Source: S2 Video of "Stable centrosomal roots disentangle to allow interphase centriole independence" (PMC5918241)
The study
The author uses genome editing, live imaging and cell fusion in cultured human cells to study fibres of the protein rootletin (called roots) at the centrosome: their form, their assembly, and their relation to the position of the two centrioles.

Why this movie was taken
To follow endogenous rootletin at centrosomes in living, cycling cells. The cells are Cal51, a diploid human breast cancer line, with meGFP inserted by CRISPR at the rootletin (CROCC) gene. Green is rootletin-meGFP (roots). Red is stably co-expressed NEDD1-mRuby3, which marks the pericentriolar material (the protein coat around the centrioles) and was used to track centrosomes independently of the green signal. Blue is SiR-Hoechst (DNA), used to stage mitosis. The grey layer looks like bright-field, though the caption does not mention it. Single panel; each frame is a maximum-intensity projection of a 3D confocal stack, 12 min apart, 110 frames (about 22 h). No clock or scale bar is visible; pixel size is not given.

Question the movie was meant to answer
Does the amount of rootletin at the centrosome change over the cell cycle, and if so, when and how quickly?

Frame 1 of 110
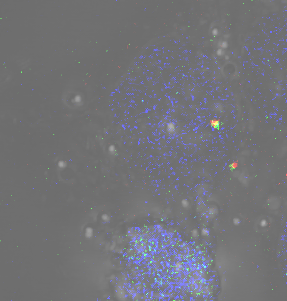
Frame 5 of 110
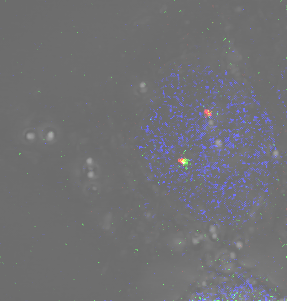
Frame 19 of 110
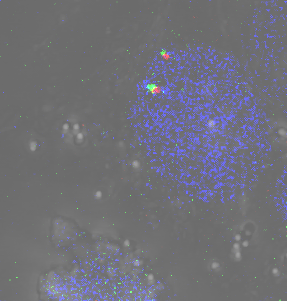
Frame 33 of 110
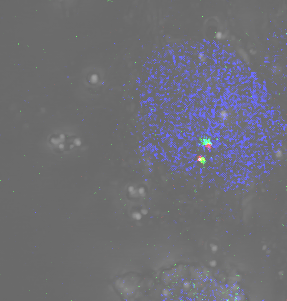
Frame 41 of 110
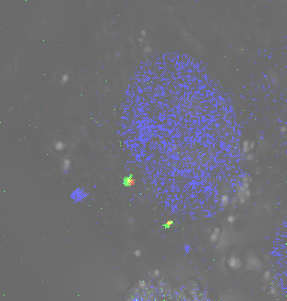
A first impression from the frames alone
Rooted centrosomes roam apart for about 9 h, then change to a close, lasting pairing hours before mitosis. Seen: from frames 1 to 46 both centrosomes carry rootletin (the smaller root is very faint at first), yet they repeatedly meet and part by up to about a nuclear width. At 46-47 the smaller-root centrosome comes beside its partner, and through 67 they never part by more than about a sixth of a nuclear width. The pair also comes to lie over the nucleus. Established: roots are thought to link centrioles throughout interphase. Inference: having roots is not enough for cohesion. A later step (intermeshing, a linker modification or a change in microtubule forces) seems to switch cohesion on, perhaps in S or G2. This is one cell, and projection hides depth.

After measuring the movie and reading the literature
Centrosomes roam apart, then pair before mitosis
In one dividing human cancer cell the two centrosomes wandered apart and met briefly for about nine hours, then stayed close for the last four hours before mitosis, but the timing did not repeat in the two other cells that could be followed into division, so a cell-cycle switch is not shown.

What is missing comes first. A timed switch needs an S-phase marker, many cells and 3D distances; the movies offer none of these. Counted across the paper's movies, a lasting premitotic pairing of four hours or more appears in one of the three cells followed into mitosis. The claim is therefore kept to one cell.

In that cell the observation is right. Both centrosomes carry roots, yet they wander for about nine hours and touch only briefly. Their 2D distance has a median of 75 px in frames 1-16, 34 px in 17-46 and 8 px in 47-67, in a nucleus about 156 px wide. A blind search places the main step after frame 46. It survives block shuffling, though weakly with long blocks (p = 0.021 for 10 frames). Contacts last at most four frames before the step and 22 frames after it. Two details of the first account need correcting: distance had already dropped around frame 17, and the pair still opens to 17-22 px in five of 21 late frames. Lying over the nucleus is not particular to the late phase.

The inference that roots alone do not ensure cohesion is supported, and the source paper says as much: rooted pairs split and rejoin, and no links are seen between separated centrioles. Root signal on the fainter centrosome rises about fourfold up to frame 46, gradually. It does not step at the change, and it does not predict distance within frames 17-46.

The inference of a later switch in S or G2 is not supported by the sister movies. A Cal51 parent in S3 splits 2.5-3 h before dividing. One of its daughters roams, then stays close for six hours, starting about 9.4 h after division; the other stays together and later splits. A HeLa cell in S4 pairs only about 1.2 h before its poles part. All three parents are paired just before pole separation, which is compatible with a late rise in cohesion but is a small count.

The best reading is reversible switching between split and joined states with very variable dwell times (inference, about 65%). Constant rates do not fit this cell, so something changed in it; linker, actomyosin and microtubule forces are untested here. Published HeLa data suggest cell-cycle regulation but with closer centrioles in G1 arrest.

The paper uses this movie for intensity alone. Nearest opened work is the source itself; one abrupt trace is what remains new. Piel (2000) could not be opened and may already describe the pattern.

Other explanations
1. A cell-cycle-timed rise in cohesion in S or G2 (about 15%). For: abrupt late step here, 5.6 h before anaphase (frame 75); 3 of 3 cells paired just before pole separation. Against: long premitotic pairing in only 1 of 3; S3 parent splits 2.5-3 h before division; one S3 daughter settles about 9.4 h after division and its sister opens. 2. Change in actomyosin or microtubule force or in cell shape, with the linker unchanged (about 15%, may combine with the first). For: actomyosin organisation sets centriole spacing in HeLa; microtubules hold unlinked centrosomes near each other. Against: nocodazole had no significant effect on spacing in HeLa; nothing marks the cytoskeleton here. 3. Projection or tracking artefact (<3%): 21 successive small 2D distances are unlikely from depth alone, and pole separation is recovered. 4. A neighbour's centrosome taken as partner (<3%): third foci near the edge at frames 8, 34, 43, 44, 59 and 61 were left out, and choice of partner at frames 8 and 43 is less certain; it does not affect frames 47-67.

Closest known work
Nearest: PMC5918241 (source, opened): same repeated splitting and rejoining of rooted centrosomes; what is left as new is one within-cell trace in which brief contacts give way abruptly to a 4-h contact before mitosis. PMC4441491 (passages opened): separated RPE1 centrosomes (>2 um) carry unconnected rootletin bundles, and cell-cycle differences in the linker are offered as a possibility; wild-type spacing in live RPE1 stays 0.5-1 um, unlike here. PMC6318293 (passages opened): HeLa centriole distance depends on actomyosin and is suggested to be cell-cycle regulated, but with G1-arrested cells the closer ones (<=2 um v up to 6 um asynchronous), opposite to a simple G1-roaming rule. PMC9595518 (passages opened): interphase centrosomes split and rejoin; cNap1 balances cytoskeletal force. PMC9597181 (passages opened): linker reassembles at mitotic exit. PMC7290758 (passages opened): measures centrosome spacing through the RPE1 cycle; no matching pairing result in the passages seen. PMC2175166 (Piel 2000, tried, not available): recalled as showing daughter-centriole roaming in G1 that declines later; untested lead that would lower novelty.

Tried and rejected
SiR-Hoechst sum for staging S phase: drifts, and mixes neighbours and dye uptake; no phase is claimed. Root amount as trigger: gradual rise, no step at frame 46, and no relation to distance inside 17-46. The earlier Mann-Whitney p (2e-7) ignores autocorrelation and is replaced by the block-shuffle values. The Markov figure in a check rests on 9 close frames and is dropped. S3 upper-pair distances before frame 75 are zero by construction; merging there rests on checks. S3 lower-pair values at frames 31-33 mix pairs, and were ignored.

